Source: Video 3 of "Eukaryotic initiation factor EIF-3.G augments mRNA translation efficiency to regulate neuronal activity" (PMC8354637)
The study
The authors examine how EIF-3.G, an RNA-binding subunit of the eIF3 translation initiation complex, acts in cholinergic motor neurons. They use acr-2(gf), a gain-of-function acetylcholine receptor subunit mutation that overexcites these neurons; earlier work showed that acr-2(gf) worms have spontaneous convulsions and uncoordinated locomotion. Convulsions are defined as contractions that briefly shorten the body.

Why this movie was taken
It is one of a set of locomotion recordings comparing wild type (Video 1), acr-2(gf) (Video 2), this double mutant and the eif-3.G(C130Y) single mutant (Video 4). Strain CZ21759, eif-3.G(C130Y); acr-2(gf), carries acr-2(gf) plus a cysteine-to-tyrosine change in the EIF-3.G zinc finger. A worm is filmed on solid nematode growth medium, in a single greyscale panel with no fluorescent marker. Age, frame interval and scale are not given for the movie, and no clock is visible in the frames supplied. Many frames are repeats. The field of view appears to be shifted during filming, so position should be judged against marks on the plate.

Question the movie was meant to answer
How does a worm carrying both mutations move, and does it convulse?

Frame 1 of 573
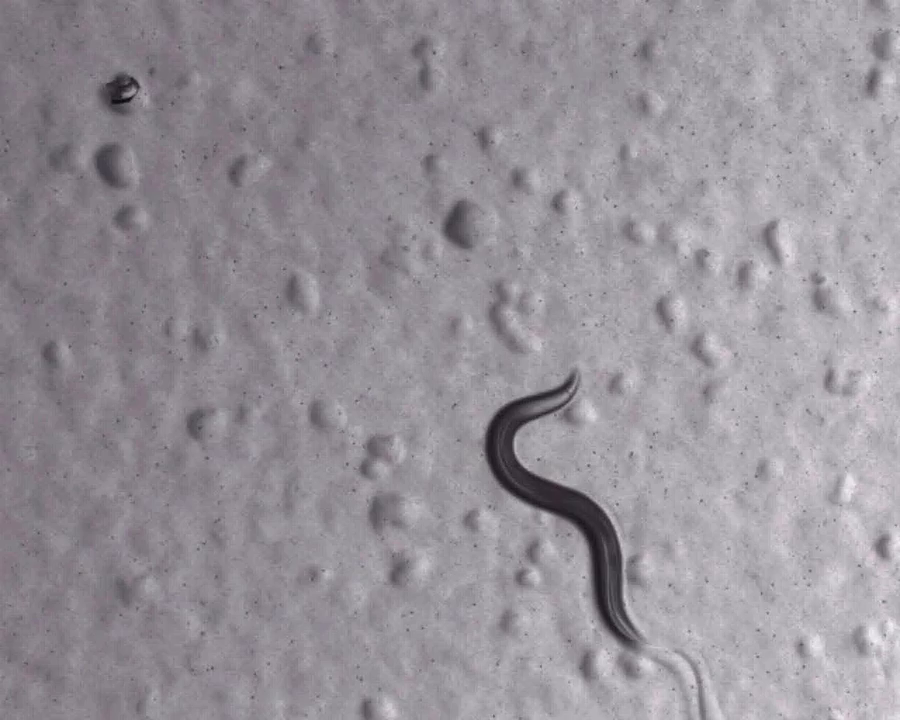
The worm crawls by passing dorsal-ventral bends along its body. Cholinergic motor neurons in the ventral cord excite muscle on one side while driving GABAergic neurons that relax the opposite side, and the cuticle and internal pressure turn this alternation into thrust against the agar. The acr-2(gf) receptor subunit overexcites the cholinergic neurons, and in earlier work that imbalance produced convulsions, in which muscle contracts together and the body briefly shortens. This animal also carries C130Y in the zinc finger of EIF-3.G, a subunit of the complex that helps load ribosomes onto mRNA. The test is whether altering translation changes the behaviour of an overexcited circuit; if it dampens motor neuron output, waves should flow with few or no shortenings.

At this moment the worm holds a coordinated posture, with a deep bend behind the probable head and an opposite, shallower bend toward the tail, so muscle is contracting on alternate sides rather than all at once. The paler, tapered leading end is probably the head and pharynx, ahead of the dark gut. A smooth, curved groove trails from the other end, suggesting that the worm has just crawled forward. The body looks extended, but one frame cannot exclude convulsions, which are brief.

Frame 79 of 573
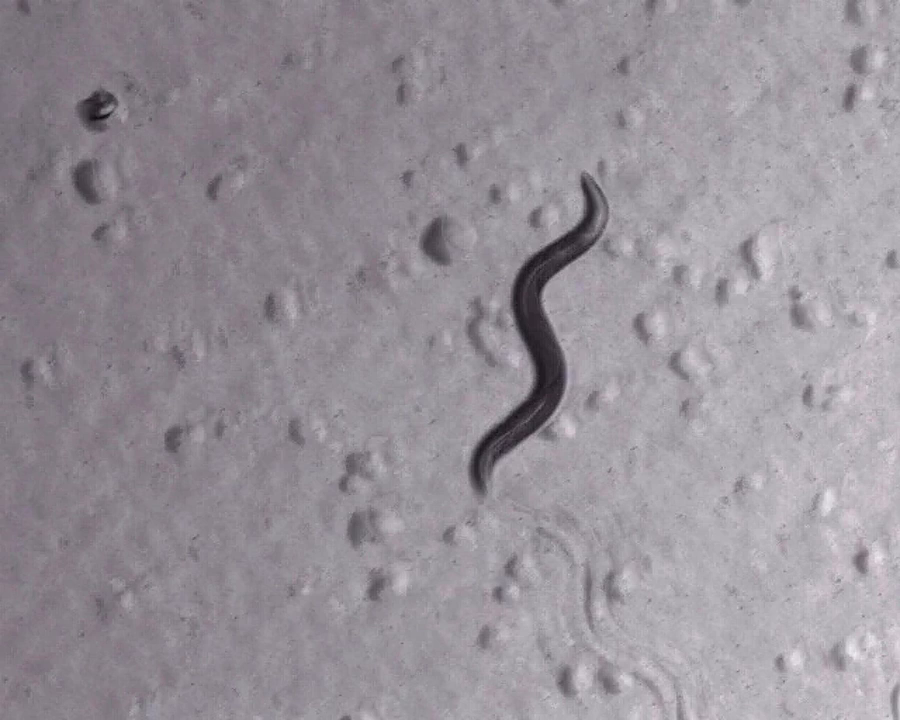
The worm's motor circuit sustains a forward run, starting new bends at the head and passing them tailward. The paler end leads and swings to one side, across to the other and back, supporting the earlier guess that it is the head. Earlier bends stay nearly fixed against plate marks while the body slides through them, so the tail now lies about where the first deep bend was, an advance of over half a body length. This low-slip crawling needs each segment to repeat the bend ahead of it; in other work, B-type cholinergic motor neurons drive forward crawling and sense the bend of the segment in front, which probably relays the wave here.

The body keeps about the same length along its curve, with no convulsive shortening in the frames seen. That fits C130Y dampening acr-2(gf) overexcitation, but convulsions are intermittent, so this short run cannot establish suppression.

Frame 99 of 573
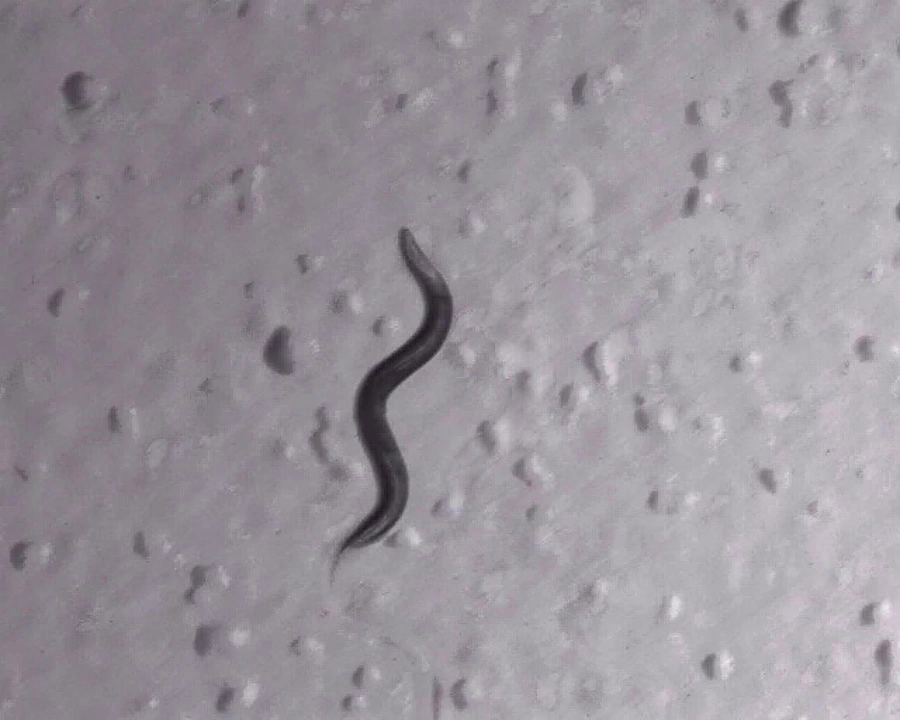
The motor circuit keeps the same forward run going, and the worm extends the next half-wave from its head. Most of its apparent displacement comes from the field being moved; measured against the plate marks, the worm advances only about one-seventh of a body length. The bend just behind the head stays nearly fixed on the agar while the pale pharyngeal region pushes past it and the dark gut enters it. The two bends farther back also hold their places, so muscle segments are contracting in sequence as each reaches the curve.

The trailing end narrows to a point where it meets a fine dark line. That line follows the curve the body has just left and is best read as the edge of the groove pressed into the agar, so crawling direction is the firmer evidence that this end is the tail.

The body is no shorter than before, and opposite bends persist, so dorsal and ventral muscle still alternate. Motion blur partway through could hide a slight twitch, but no sustained contraction interrupts the run. This remains consistent with C130Y dampening cholinergic overexcitation, without showing how.

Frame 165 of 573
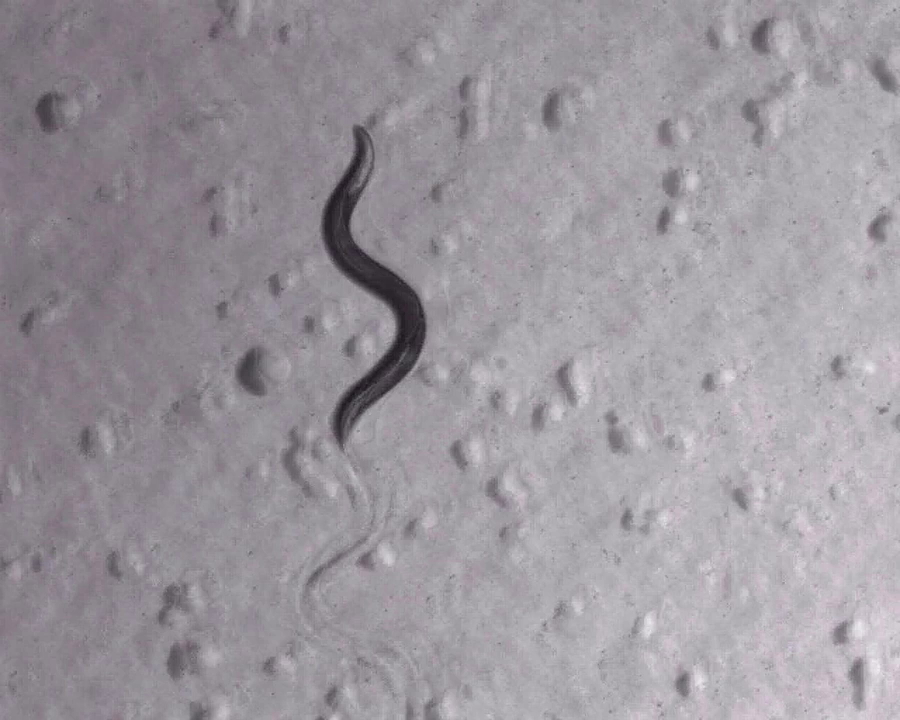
The worm's motor circuit completes another head swing and passes the resulting bend into the body without breaking the forward run. The head curls sharply to one side, turns back across and then starts to return, leaving a new bend behind the pharynx. By the plate marks the worm advances about a third of a body length in a straight line, or two-fifths along its winding path. The bend that was behind the head barely moves on the agar and now lies in the rear half of the body, while the tail has reached the former mid-body bend. Head circuits probably set this rhythm, with ventral cord motor neurons relaying it.

The tail cuts slightly inside the groove, so there is a little slip, but the track stays smooth. The worm briefly spans less distance end to end because its head bends sideways, not because its body contracts: length along the curve is unchanged within error, so no convulsion is seen.

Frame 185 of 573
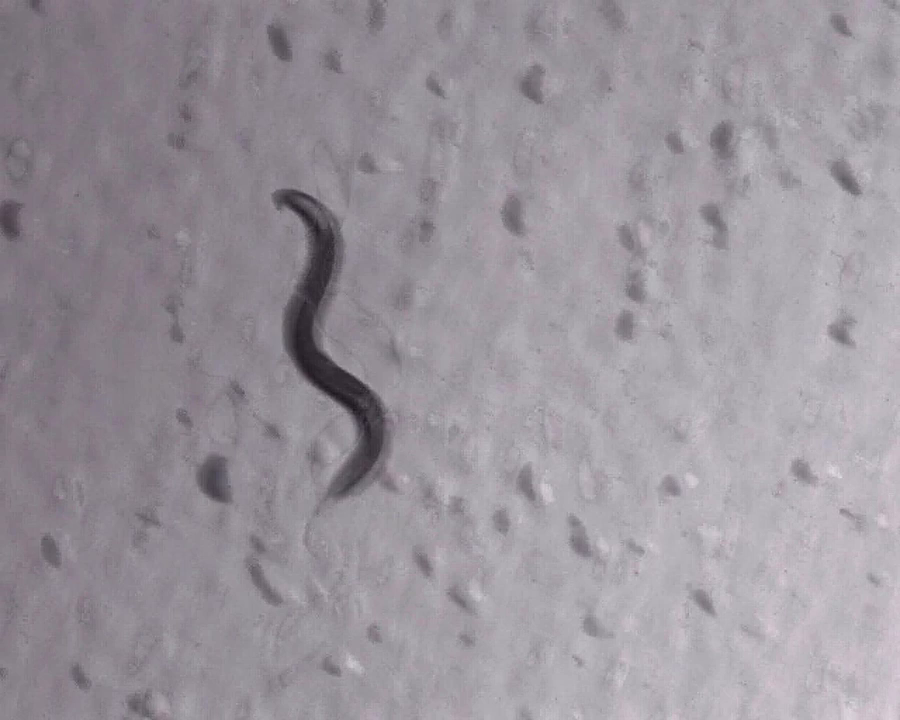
The worm's head circuit completes the swing that was just beginning, and the forward run continues. The pharyngeal region first pushes almost straight ahead, then curls sharply toward the side it had begun to turn to, so muscle on the inside of that curl is probably contracting while the opposite side relaxes. This deepens the next bend just behind the pharynx.

The two bends behind it stay almost fixed against the plate marks as the body slides through, and the tail advances about one-sixth of a body length along the path just occupied by the rear body. The slight slip noted earlier is not obvious here, which fits each segment faithfully repeating the bend ahead.

The body keeps its length along the curve within error, so the head curl is a local steering bend, not a convulsion. Movement of the field smears and doubles the outline, so apparent width says little about muscle tone. The run still fits dampened overexcitation, but cannot show whether C130Y is responsible.

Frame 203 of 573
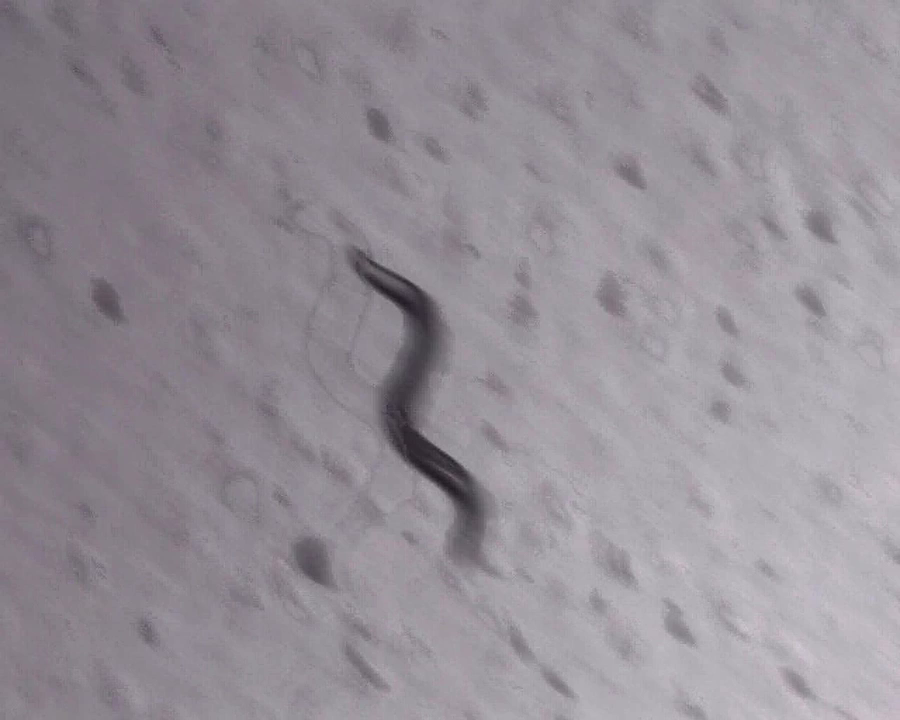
The head circuit releases the sharp curl and straightens the pharyngeal region while the ventral cord keeps the same wave moving. The head stays hooked at first and gains little ground, then uncurls and pushes ahead, so muscle on the inside of the curl is probably relaxing as the opposite side takes over.

Most of the apparent displacement is again the field being moved; against the plate marks the worm gains only about a tenth of a body length. Its three bends stay nearly fixed on the agar while the tail draws forward steadily, showing that thrust from the body continues even when the head pauses to steer.

The groove stays on the plate as the tail leaves it, recording the path that the trunk has followed. No shortening beyond the measuring error is seen along the curve, although blur would hide a small twitch. This extends the run without testing C130Y's mechanism.

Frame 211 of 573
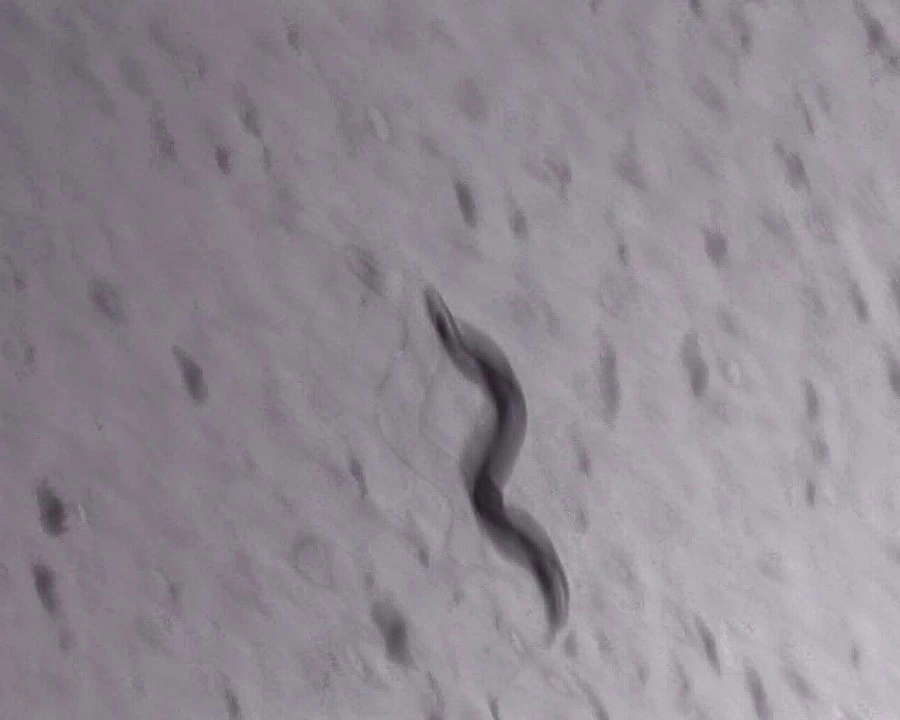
The head circuit starts the next half-wave by releasing the earlier turn and swinging the nose back toward the other side. A new, shallow opposite bend appears just behind the head, which probably means the active muscle there has switched sides. The larger bends farther back persist, so dorsal and ventral muscle still alternate along the trunk.

Most of the displacement is again the moving field. The nose reaches ahead by less than a tenth of a body length and the tail follows by only a few hundredths, so this interval shows steering better than forward travel. The tail's gain is smaller than its earlier pace would give, which suggests that trunk thrust is easing, but field movement makes so short an interval uncertain.

Length along the curve is unchanged within the error set by the doubled outline. No convulsive shortening is seen, but blur prevents judging muscle tone from width and could hide a small twitch.

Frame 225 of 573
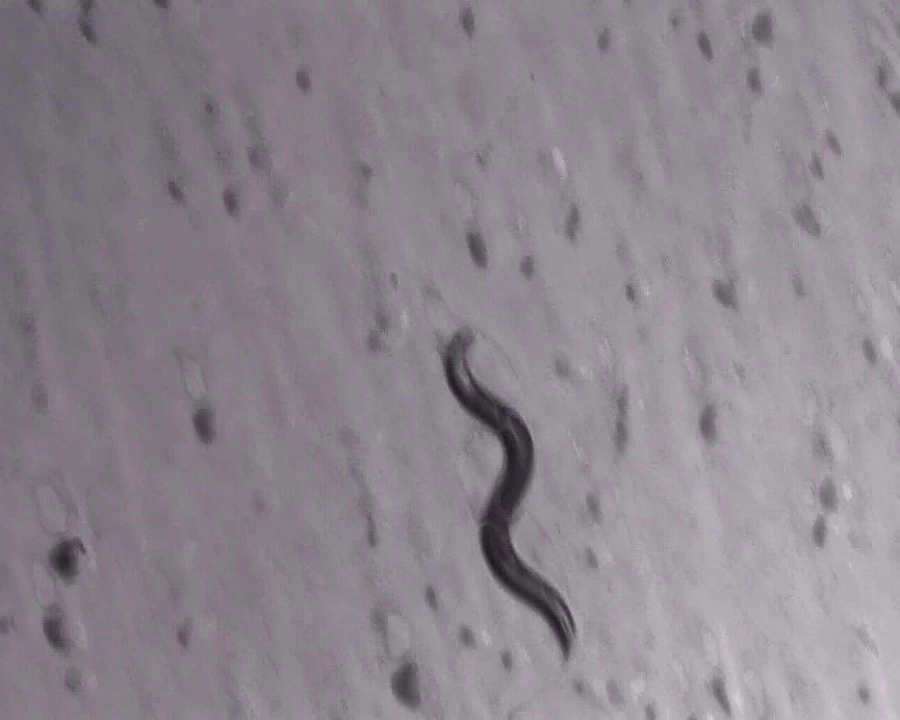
The head circuit continues the switch it had begun: the shallow bend behind the head becomes more definite, and the nose turns off its old line to point nearly straight ahead. Muscle on the inside of this new bend is probably contracting while the side active earlier relaxes. The nose is smeared against a sharper trunk, which suggests that it is still swinging faster than the body is crawling.

Most of the displacement is again the moving field. Against the plate marks the two larger trunk bends stay almost in place, and the tail draws forward by only a few hundredths of a body length. The worm has therefore slowed to well under half its earlier pace while the head steers. Trunk thrust has probably dropped for a moment; why cannot be told from the movie, and the passing disturbance of a moving plate is one possibility.

Slowing is not shortening. Length along the curve is unchanged within error and alternating bends persist, so no convulsion is evident.

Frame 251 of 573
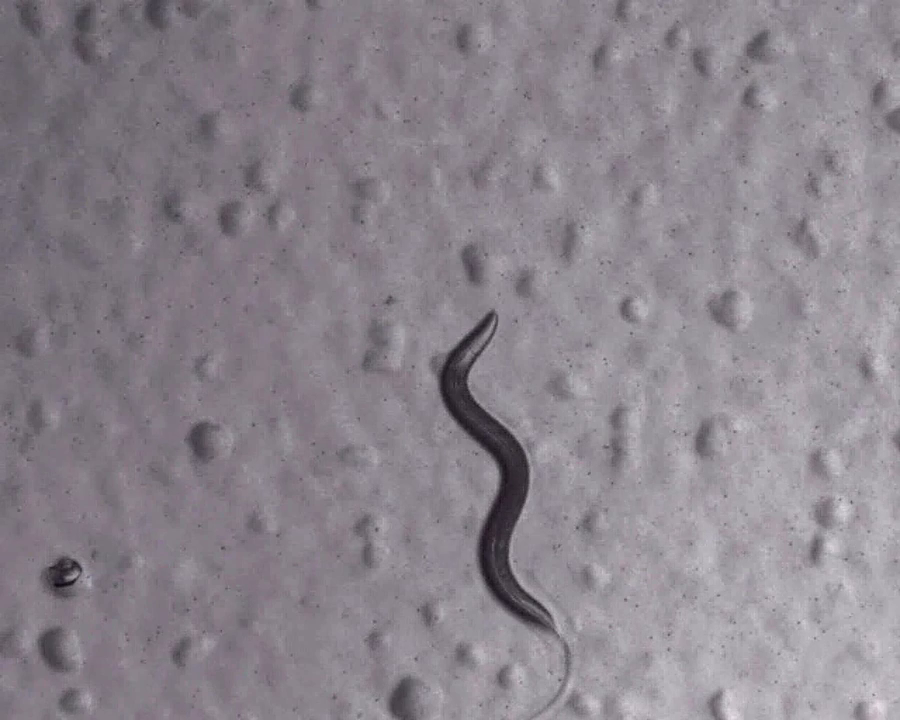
The head circuit drives the new half-wave to its peak and then releases it, while the ventral cord keeps carrying the earlier bends along the trunk. The pharyngeal region first points nearly ahead, then hooks sharply to one side, and finally opens out and reaches forward on that same side. Muscle inside the hook probably contracts briefly and then relaxes, repeating the curl-and-release seen in the previous cycle.

Against the plate marks, nose and tail both advance a little over a tenth of a body length, so the worm is picking up again after the near-pause but is still slower than early in the run. The bend behind the head holds nearly still and the rear body lies slightly inside its groove, so grip on the agar is good but not perfect.

Now that the field has come to rest and the outline is sharp, the length along the curve is unchanged within error and opposite bends persist, so no convulsion is seen. The smooth run remains consistent with C130Y dampening overexcitation, but does not prove it.

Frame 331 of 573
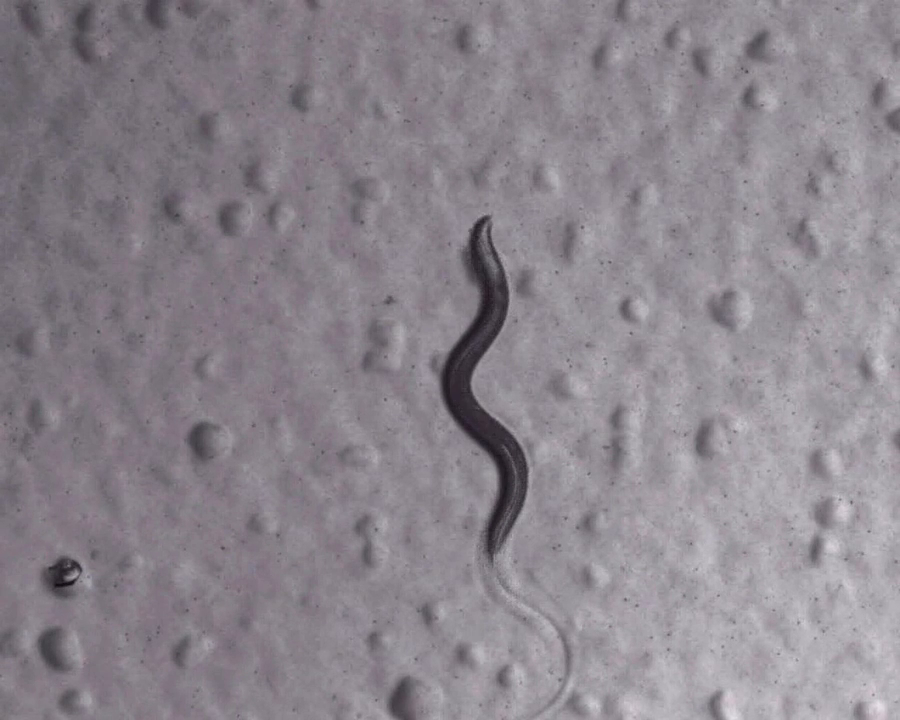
The motor circuit carries the run through a fresh half-wave, but slowly. The head uncurls, points ahead for an unusually long stretch and then swings to the opposite side, leaving a new bend behind the pharynx. Muscle on the inside of that bend is probably contracting as the previously active side relaxes, and the nose tip then begins to flex back, so the next switch may be starting.

The field is still here, giving a cleaner measure: nose and tail both advance about a quarter of a body length, roughly half the pace of the early run. The worm almost pauses around frames 284–310, when the nose is pushing past raised marks on the plate, and then moves on; whether the marks slow it is a guess. The bend formerly behind the head stays fixed on the agar and now lies near mid-body, while the old mid-body bend has become the rear one. The tail leaves its last bend as an exposed curve of groove, so each segment closely repeats the one ahead.

Nose and tail gain equal ground and length along the curve is unchanged within error, so the near-pause is not a convulsion. Crawling stays coordinated despite acr-2(gf), but C130Y's part still depends on comparison with the single mutants.

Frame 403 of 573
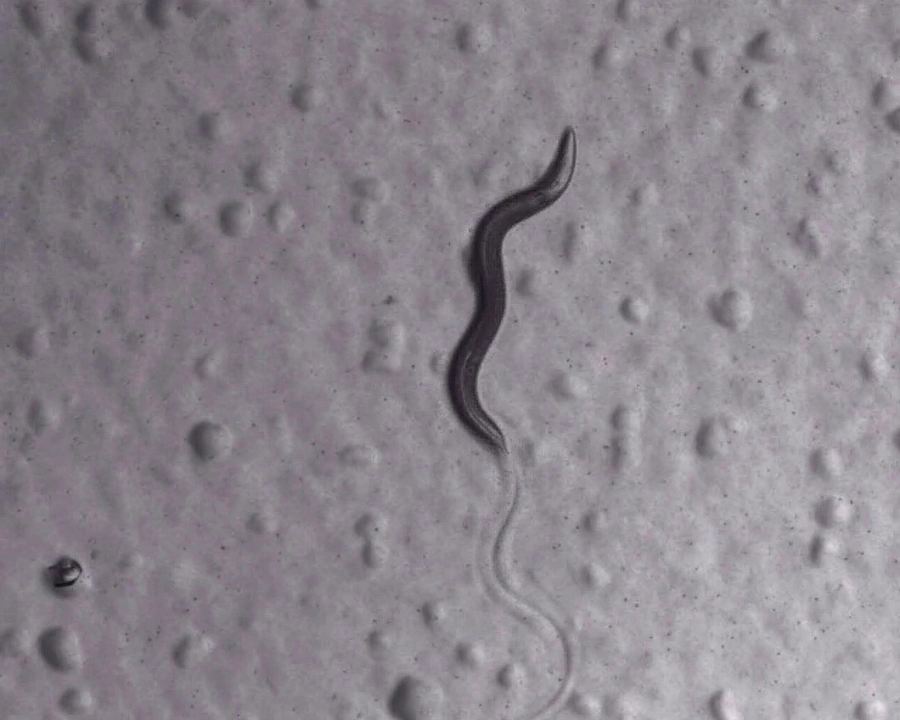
The motor circuit completes the switch that the flexing nose foreshadowed and keeps the forward run going. The pharyngeal region curls until it points almost sideways, then opens out as the nose tip turns back and pushes ahead. Two opposite bends now lie behind the nose, so muscle on one side probably drove the hook before the opposing side took over in sequence.

The field stays still, and the worm advances about three-tenths of its length, a little faster than in the previous interval. The former mid-body bend holds its place on the agar and now lies just ahead of the tail, while the old rear bend remains only as groove. The bend between loses about half its depth as the body slides through it, from a turn of roughly 60 degrees to 35, and the tail leaves slightly inside its old track. Segments therefore repeat the position of the wave faithfully but not its full amplitude, probably because muscle in the rear follows this bend less strongly.

Length along the curve is unchanged within error, and the head's pause at the hook does not stop the tail. No convulsion is seen, extending the run of coordinated dorsal-ventral alternation despite acr-2(gf).

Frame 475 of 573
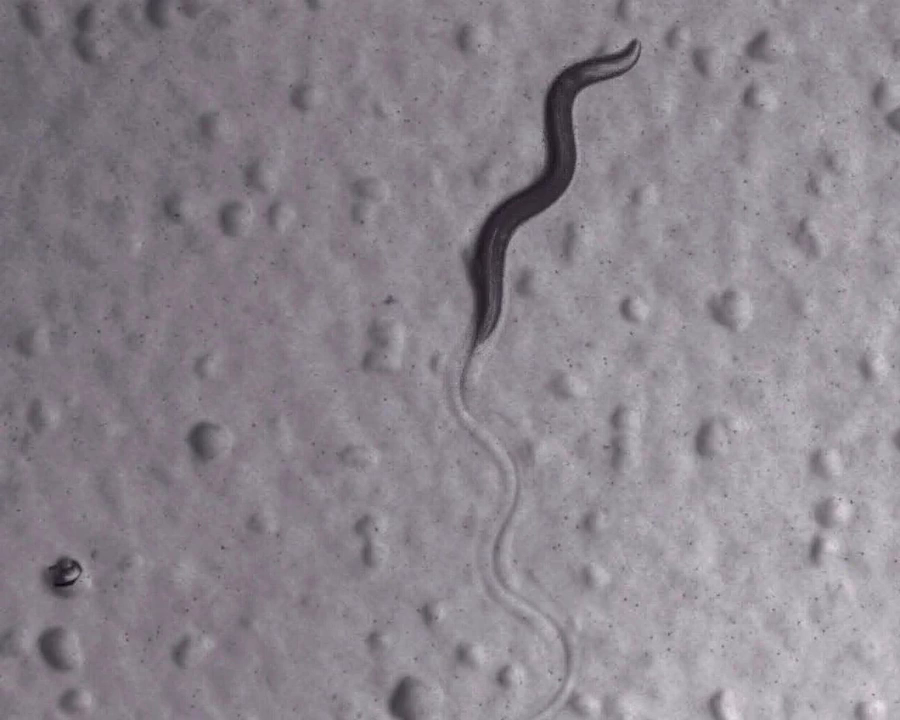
The worm's motor circuit completes about one full undulation cycle and keeps the forward run going. The head flexes to one side, reaches ahead, hooks sharply to the other side and opens out, and the nose tip then turns back, so it ends near the phase where this interval began. Muscle on the two sides of the head has therefore probably taken turns contracting, adding two new half-waves to the front of the body. The alternation is orderly but not clock-like: bends to the same side have started anywhere from about 75 to 120 frames apart, with the longest gap around the near-pause.

Both nose and tail advance about three-tenths of a body length. The bend forming behind the pharynx keeps its place on the agar while the dark gut slides into it, and the next one now lies in the rear body. The tail leaves its last bend as groove with little slip. The trunk bends now turn through about 60 degrees, half the depth of the deepest early in the run, so the worm travels along a straighter path.

Length along the curve is unchanged within error, so no convulsion is seen. This extends the coordinated run but does not isolate C130Y's contribution.

